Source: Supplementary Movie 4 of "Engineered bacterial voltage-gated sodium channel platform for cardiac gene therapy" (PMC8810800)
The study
The authors express a small engineered bacterial sodium channel (h2SheP) in heart muscle cells by viral delivery and test its effects on electrical excitability and conduction, in culture, in computer models and in mice.

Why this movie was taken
It belongs to tests on neonatal rat ventricular myocyte monolayers given 100 µM phenylephrine, used to model hypertrophy and abnormal calcium handling. Membrane voltage was mapped at 37 °C with the dye Di-4-ANEPPS and a hexagonal array of 504 optical fibres, 20 mm across (750 µm resolution, 2.4 kHz sampling). Blue is resting and red is activated tissue (colour key given for a related figure). A pulse sign marks the pacing electrode; white flashes mark pacing pulses. The trace below is the voltage at the white asterisk, away from the electrode; the red vertical line is probably the current time. The printed clock and asterisk position differ between the first and last frames, so the file probably joins separate recordings. Which are treated, and whether the cells carry h2SheP or control virus, is not stated for the frames seen.

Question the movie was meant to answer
What electrical activity do the monolayers show with point pacing, and does phenylephrine treatment change it?

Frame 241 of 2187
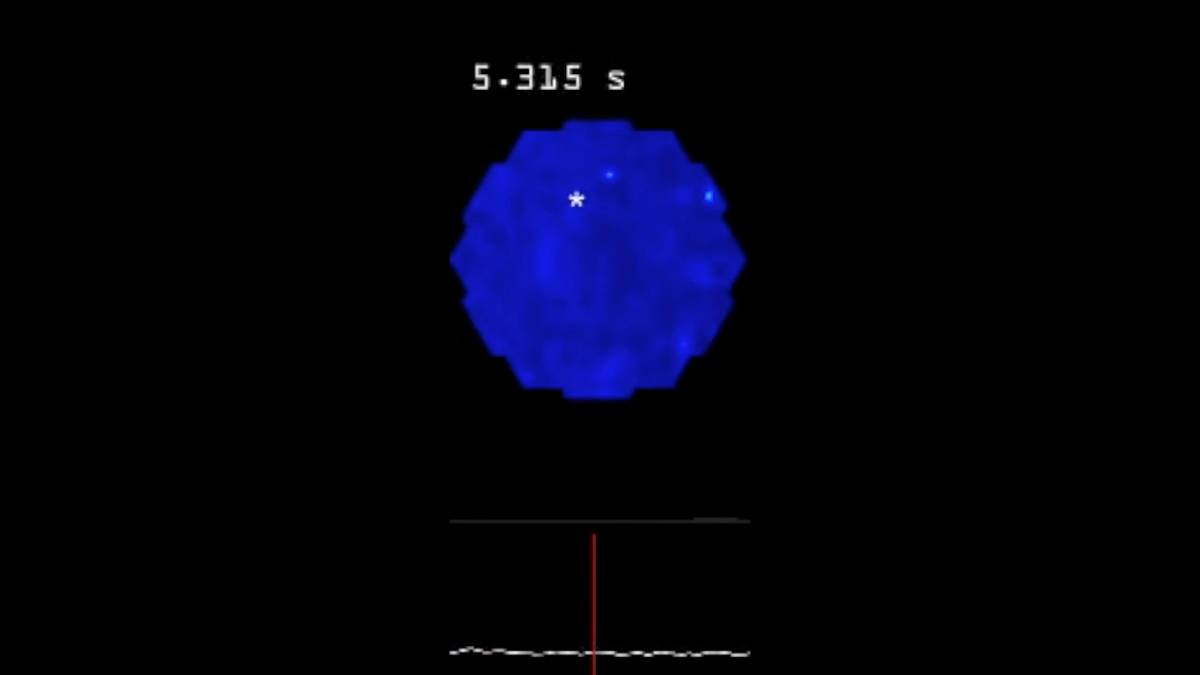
The sheet of neonatal rat ventricular myocytes is electrically quiet here, its cells resting between beats. An opening card names it as a control monolayer without phenylephrine that "shows normal 1:1 propagation", so it is the untreated reference. Di-4-ANEPPS, a dye in the cell membranes, reports resting voltage across practically the whole 20 mm field, and the trace at the recording site stays flat on both sides of the time cursor, so no action potential passes that site in the displayed window. A few isolated bright points are probably noise in single fibres, since depolarized cells in a coupled sheet would be expected to pull on their neighbours.

In such monolayers, inward-rectifier potassium current generally holds the cells near rest. A stimulus that brings enough of them to threshold opens sodium channels; the inward current flows through gap junctions and excites the next cells, so a wave spreads. Calcium current then sustains the plateau, and potassium currents repolarize the membrane.

Point pacing tests whether each stimulus yields one orderly wave followed by rest, the 1:1 response named on the card. Neither a pacing flash nor the electrode mark is visible yet, so this rest shows only that the untreated sheet is not firing spontaneously at this moment; it does not reveal whether h2SheP is present.

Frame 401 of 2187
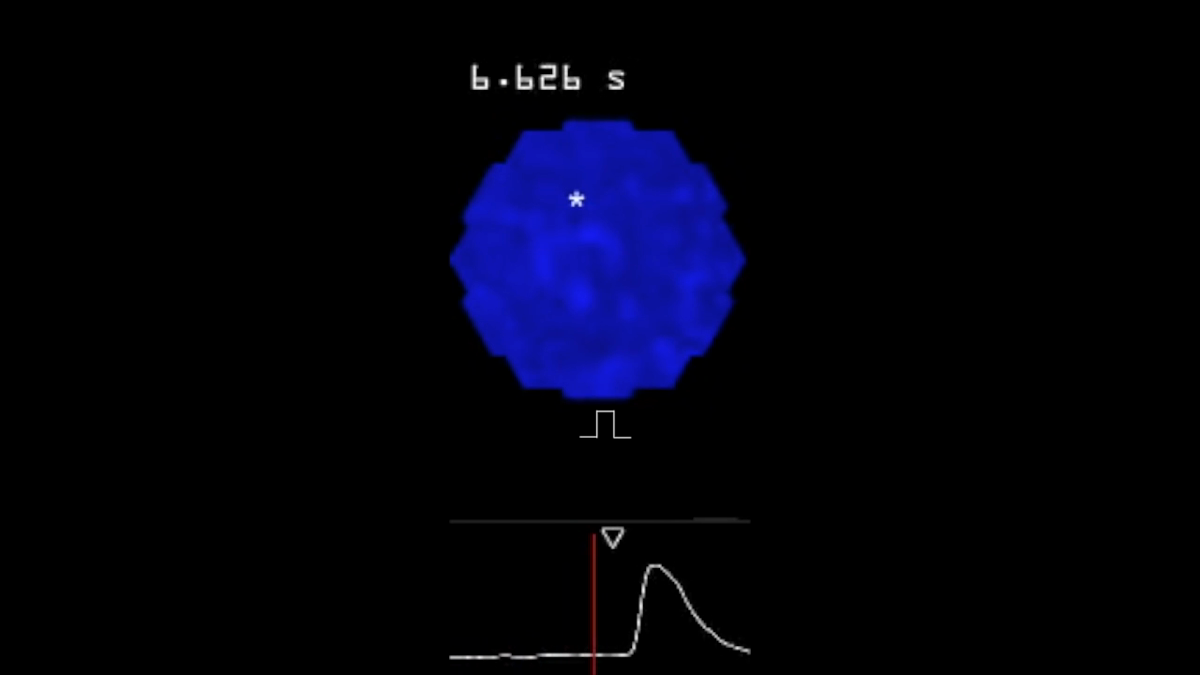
The untreated myocyte sheet completes one paced beat, returns to rest, and is about to receive the next stimulus. At 5.676 s, about 20 ms after the pulse, cells in a continuous region on the electrode side have fired; by 5.708 s the front has swept past the recording site and only the far margin still rests. Front to front, it moves at about 22 cm/s.

The steep upstroke and this spread are what sodium current relayed through gap junctions would produce. By 5.741 s practically the whole sheet is depolarized and only cells beside the electrode have begun to repolarize, which fits their having fired first. The slower decline probably reflects waning calcium current and growing potassium current. By about 5.84 s nearly every region is resting again. A small patch about 4 mm from the electrode fades more slowly but excites no neighbours, so no re-excitation follows.

The next pulse, due about 30 ms from now, comes 1 s after the last and is followed on the trace by a similar action potential. This is one-to-one capture at 1 Hz, with no sign of arrhythmia in this interval.

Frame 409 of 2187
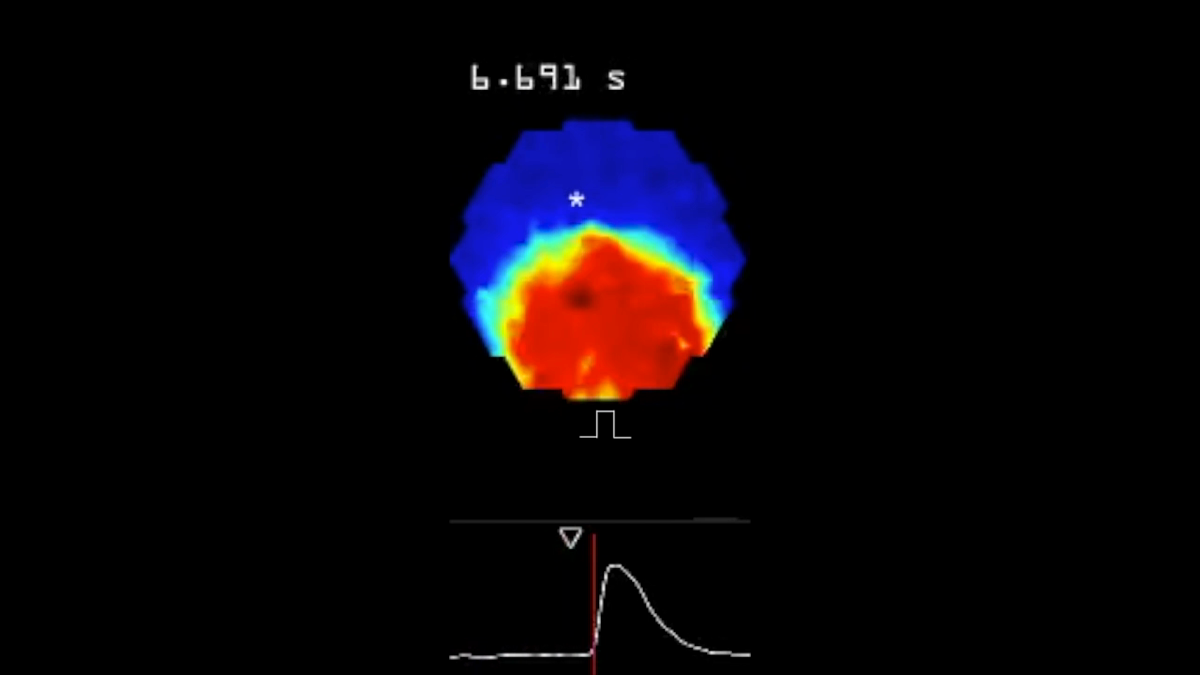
The myocyte sheet captures this pulse and carries one continuous wave away from the electrode. The first cells to depolarize form a small cluster about 3 mm inside the near edge; about 37 ms after the stimulus, the tissue behind an arched front is depolarized and everything ahead still rests. The trace is just starting its upstroke as the front nears the recording site.

Activated cells probably act as current sources, passing sodium-driven depolarization through gap junctions to resting neighbours. The front has no gap that would indicate conduction block. Its graded, uneven edge, broader on one flank, may reflect local differences in cell alignment, coupling or excitability, though 750 µm sampling also blurs it.

The front's 8–9 mm advance from that cluster gives about 23 cm/s, including any capture delay, which repeats the speed of the previous beat. Repeatable speed and shape are what a uniformly excitable, well-coupled sheet should give.

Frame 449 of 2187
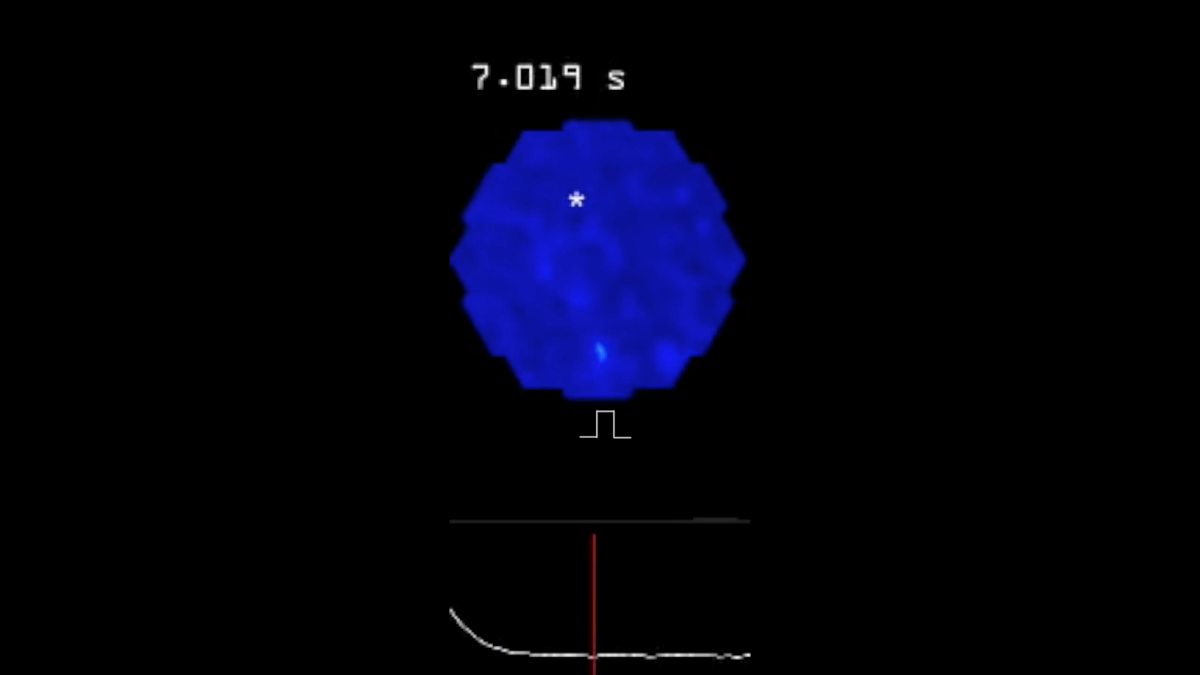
The wave finishes crossing the myocyte sheet, and recovery then sweeps after it. By 6.757 s the far side is depolarized while cells near the electrode are already repolarizing. By 6.790 s that near region is largely resting, and by 6.855 s practically the whole sheet is. The front had reached both flanks about equally, yet the flank nearer the recording site recovers first. Action potential duration therefore probably varies regionally, perhaps through differing potassium or calcium currents. The delay is short, and no wave re-enters the recovered tissue.

At the recording site the action potential lasts roughly 80–90 ms at half height, and the trace then stays flat for about 240 ms beyond the cursor, with no afterdepolarization or extra beat there.

One small patch near where the beat began fades slowly and is still faintly visible at 7.019 s. This weakens my earlier reading of such points as noise; contraction distorting the dye signal seems likelier than sustained depolarization, which coupled resting neighbours would oppose.

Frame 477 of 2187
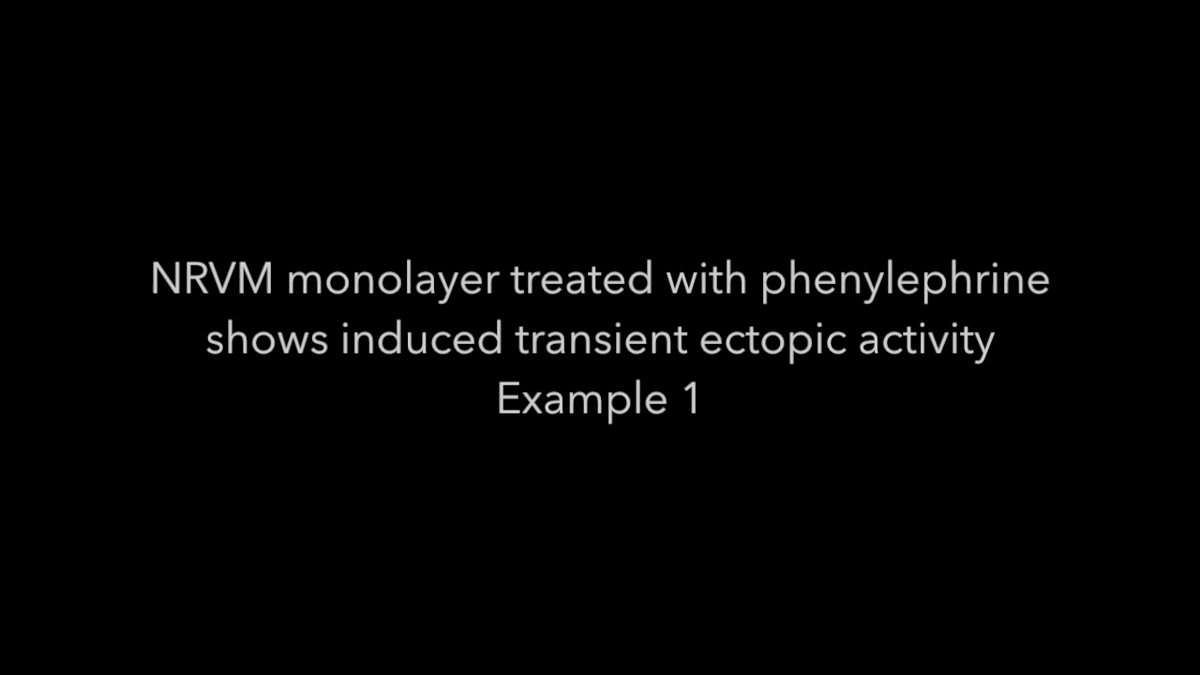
The untreated myocyte sheet ends its recording fully at rest, having fired one wave per stimulus in the beats seen, as its card stated. The patch near where the beat began has faded into the resting background by 7.084 s, about 230 ms after the rest of the sheet recovered, and it excites no neighbours. It was therefore not acting as an ectopic focus, and slow mechanical relaxation remains a plausible cause. The trace also stays flat past 7.150 s, without a delayed afterdepolarization at that site.

The next recording is labelled as a phenylephrine-treated sheet with "induced transient ectopic activity". Ectopic beats would arise away from the electrode or without a pulse, then stop. Phenylephrine's α1 signalling can overload calcium stores; leaked calcium leaving through the sodium–calcium exchanger depolarizes the membrane. Automaticity or brief re-entry could also produce extra beats, and voltage maps can help separate a focal origin from a circuit. The title does not mention h2SheP.

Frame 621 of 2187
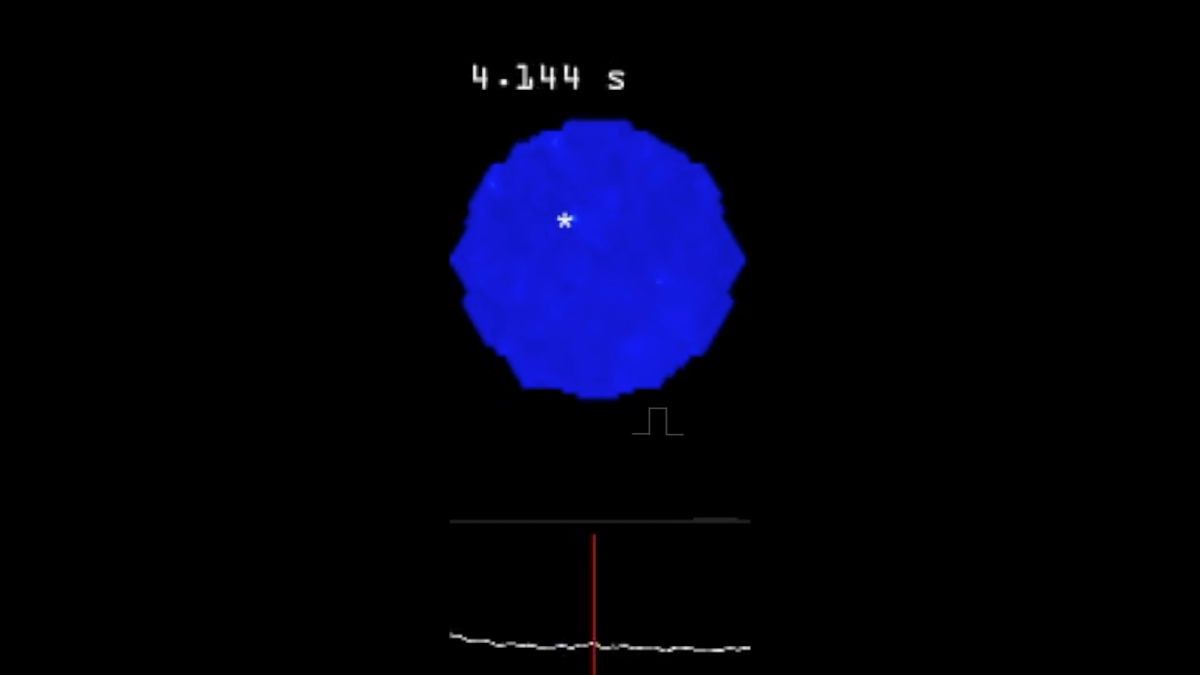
The phenylephrine-treated myocyte sheet is resting between beats at 4.144 s, with almost every recording site at its resting level and no pacing flash. At the asterisk, about 15 mm from the electrode, a small decline levels off well before the cursor. It is probably the tail of a previous action potential, as potassium currents complete repolarization, although baseline drift could look the same. The trace then stays flat to the end of the displayed window, so no extra beat or delayed afterdepolarization is visible there.

Treatment has therefore not left these cells continuously firing or locked in re-entry. That fits activity that has to be induced, perhaps by pacing that loads the cells with calcium, but no ectopic beat has been seen yet. Optical signals are usually scaled within each recording, so the similar resting map cannot exclude a small shift in resting potential. The faint isolated points excite no neighbours and offer no evidence of an ectopic focus.

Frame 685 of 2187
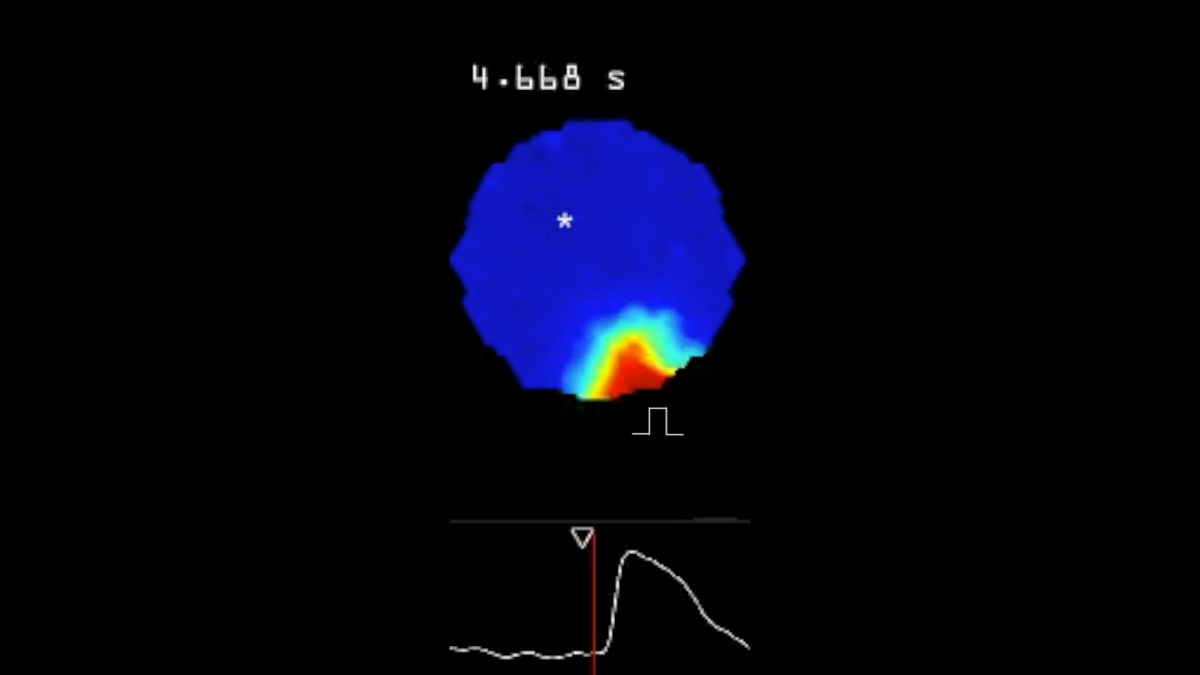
The phenylephrine-treated myocytes stay at rest for about half a second, then fire only when stimulated, so this beat is paced rather than ectopic. By 4.668 s, about 20 ms after the pulse marker, cells at the margin beside the electrode have depolarized and a continuous front has advanced some 3–5 mm inward, with resting tissue ahead. The front reaches the recording site 8–9 mm farther on roughly 30 ms later, suggesting about 27 cm/s. Sodium current and gap-junction coupling therefore still support conduction at a speed close to the first sheet's.

Recovery looks slower. The action potential lasts roughly 140 ms at half height, against 80–90 ms before. In neonatal rat ventricular myocytes, phenylephrine reduces transient outward potassium current and prolongs the action potential [PMC8473944], which could also let in more calcium; two different sheets and sites cannot establish that here. The long tail supports reading the decline near 3.9 s as the end of an earlier beat, probably about 1 s before this one.

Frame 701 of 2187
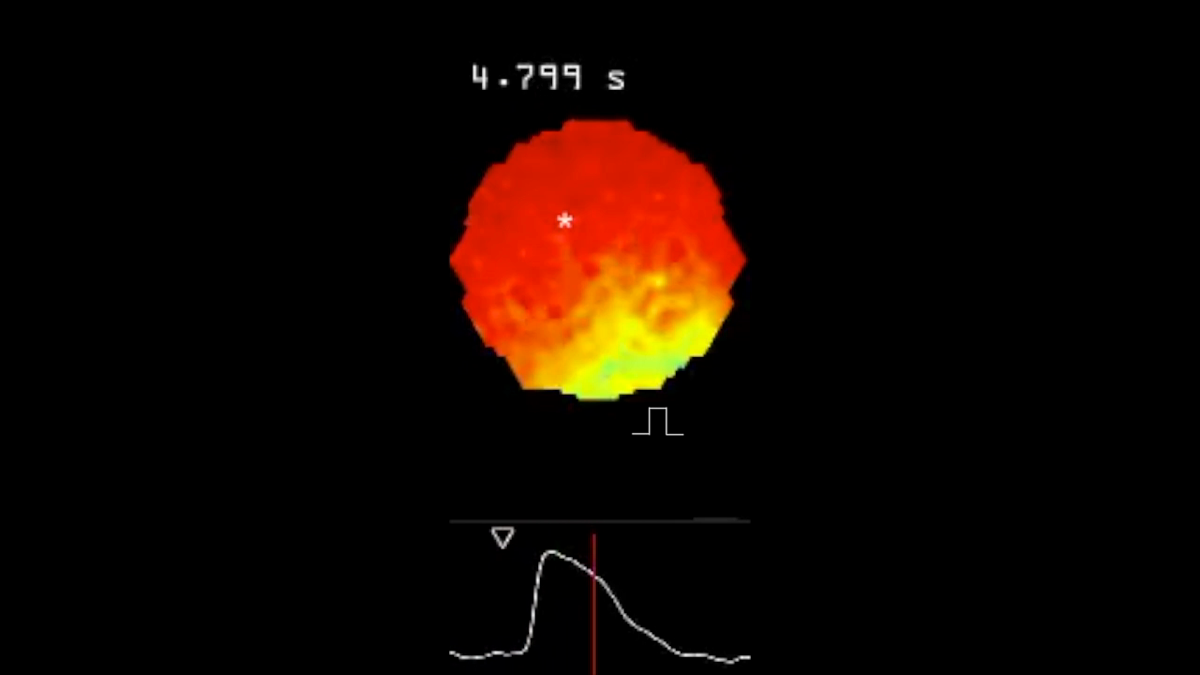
The phenylephrine-treated myocyte sheet conducts this paced beat edge to edge and then starts recovering from the electrode side, so cells repolarize in roughly the order they fired. The wave is a continuous arch at 4.701 s, having advanced 8–9 mm in 33 ms (about 26 cm/s), and every region is depolarized by 4.734 s, with no block.

The slow phase is the plateau. About 120 ms after the pulse even cells beside the electrode remain depolarized, whereas in the first sheet they were recovering by about 90 ms. This extends the longer action potential beyond the recording site, although treatment remains only a probable cause.

By 4.799 s the near cells are about half recovered, while the far ones hold their plateau. The recovery border is broad and patchy, probably because small, slow calcium and potassium currents vary locally; contraction may add mottling. No recovered region re-excites, and the recording site settles to rest without an extra beat through about 5.05 s.

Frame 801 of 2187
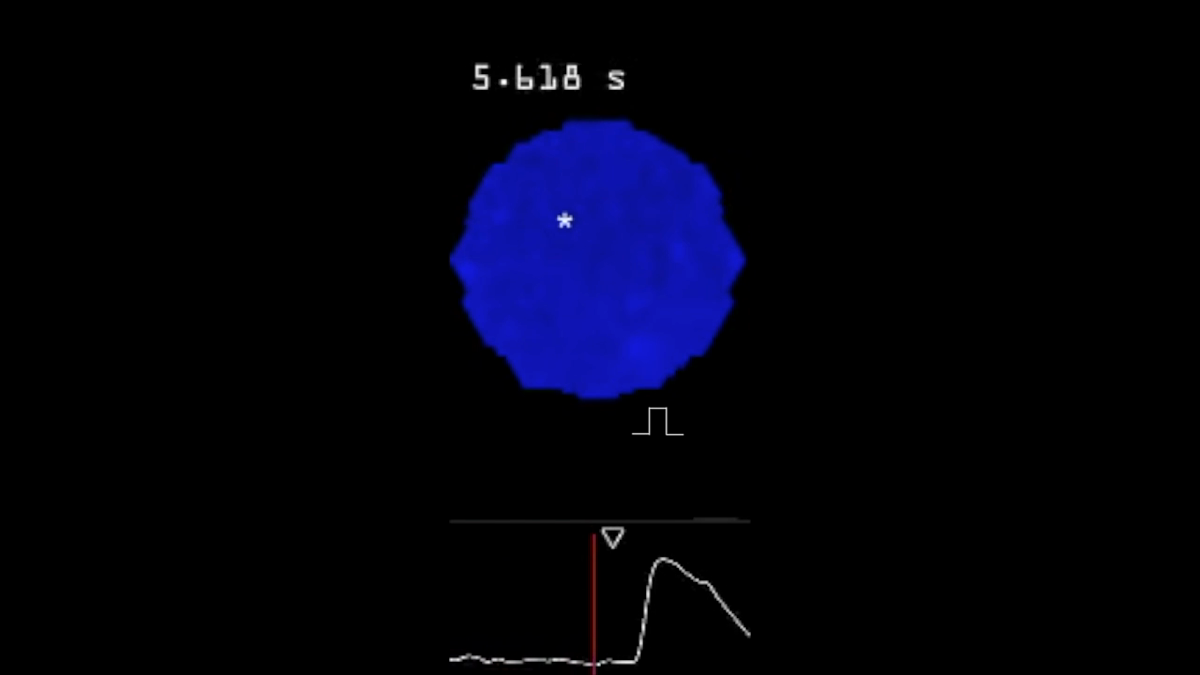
The phenylephrine-treated myocytes finish repolarizing and then rest for about two-thirds of a second, without an ectopic beat. Within 130 ms of the far cells holding their plateau, the whole sheet is back near rest by 4.930 s, presumably because calcium current inactivates while potassium currents take over. One tiny spot at the far edge fades last. Being among the last regions to fire could explain the delay, but so could motion or noise at a single fibre, and it excites no neighbours.

The flat trace through the pause shows no delayed afterdepolarization at the recording site, so any calcium leak there was too small to depolarize the membrane detectably. The next pulse comes about 30 ms after the current moment, 1 s after the last. It again yields an upstroke roughly 50 ms later and a similarly long action potential, which suggests repeatable capture and conduction. A slight shoulder on its decline is too small to call an early afterdepolarization. The ectopic activity named in the title has still not appeared.

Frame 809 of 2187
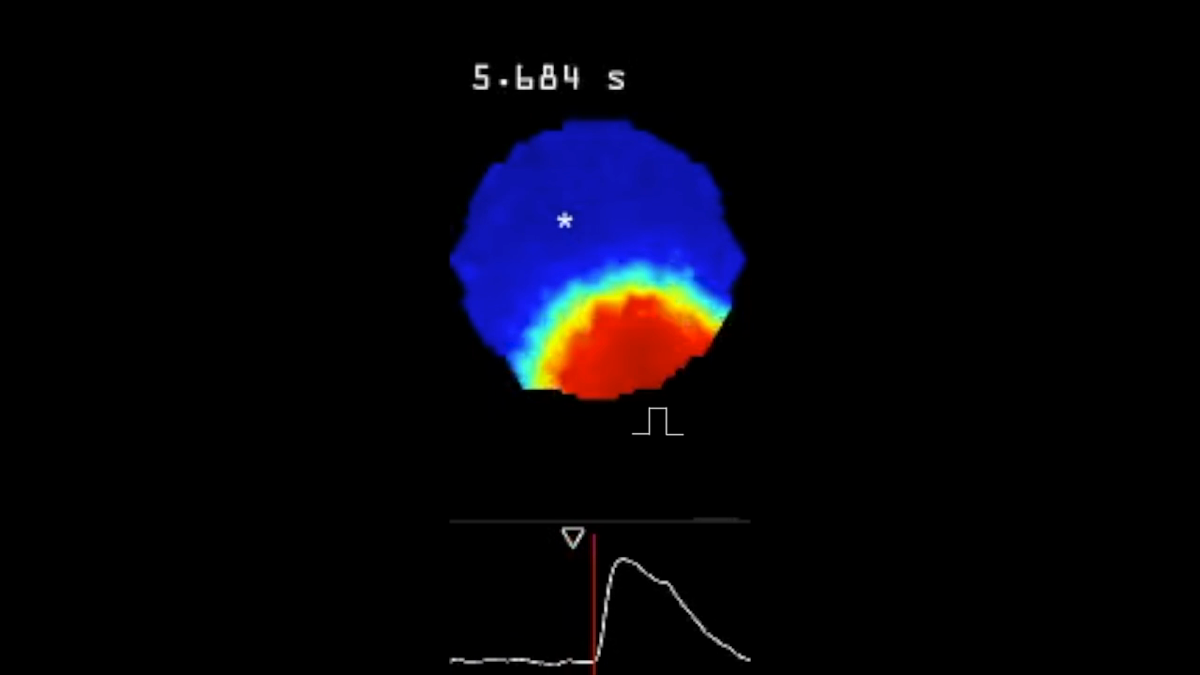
The phenylephrine-treated myocyte sheet captures the next pulse at the electrode, so this beat is again paced rather than ectopic. During the stimulus only a small cluster at the adjacent margin begins to depolarize. By 5.684 s, about 35 ms after the pulse, that cluster has become one continuous arch some 6–7 mm deep, with resting tissue ahead and no second focus.

The front still has about 5 mm to go to the recording site, where the half-upstroke comes roughly 15–20 ms later. That is consistent with the 25–27 cm/s of the previous treated beat. The lower average from the pulse itself, nearer 20 cm/s, probably includes time for enough cells to reach threshold together and drive their resting neighbours. The wave runs slightly farther along the near margin toward one flank, perhaps through local cell alignment or coupling.

The trace now shows the earlier shoulder giving way to a smooth fall to rest, which further weakens any reading of it as an early afterdepolarization.

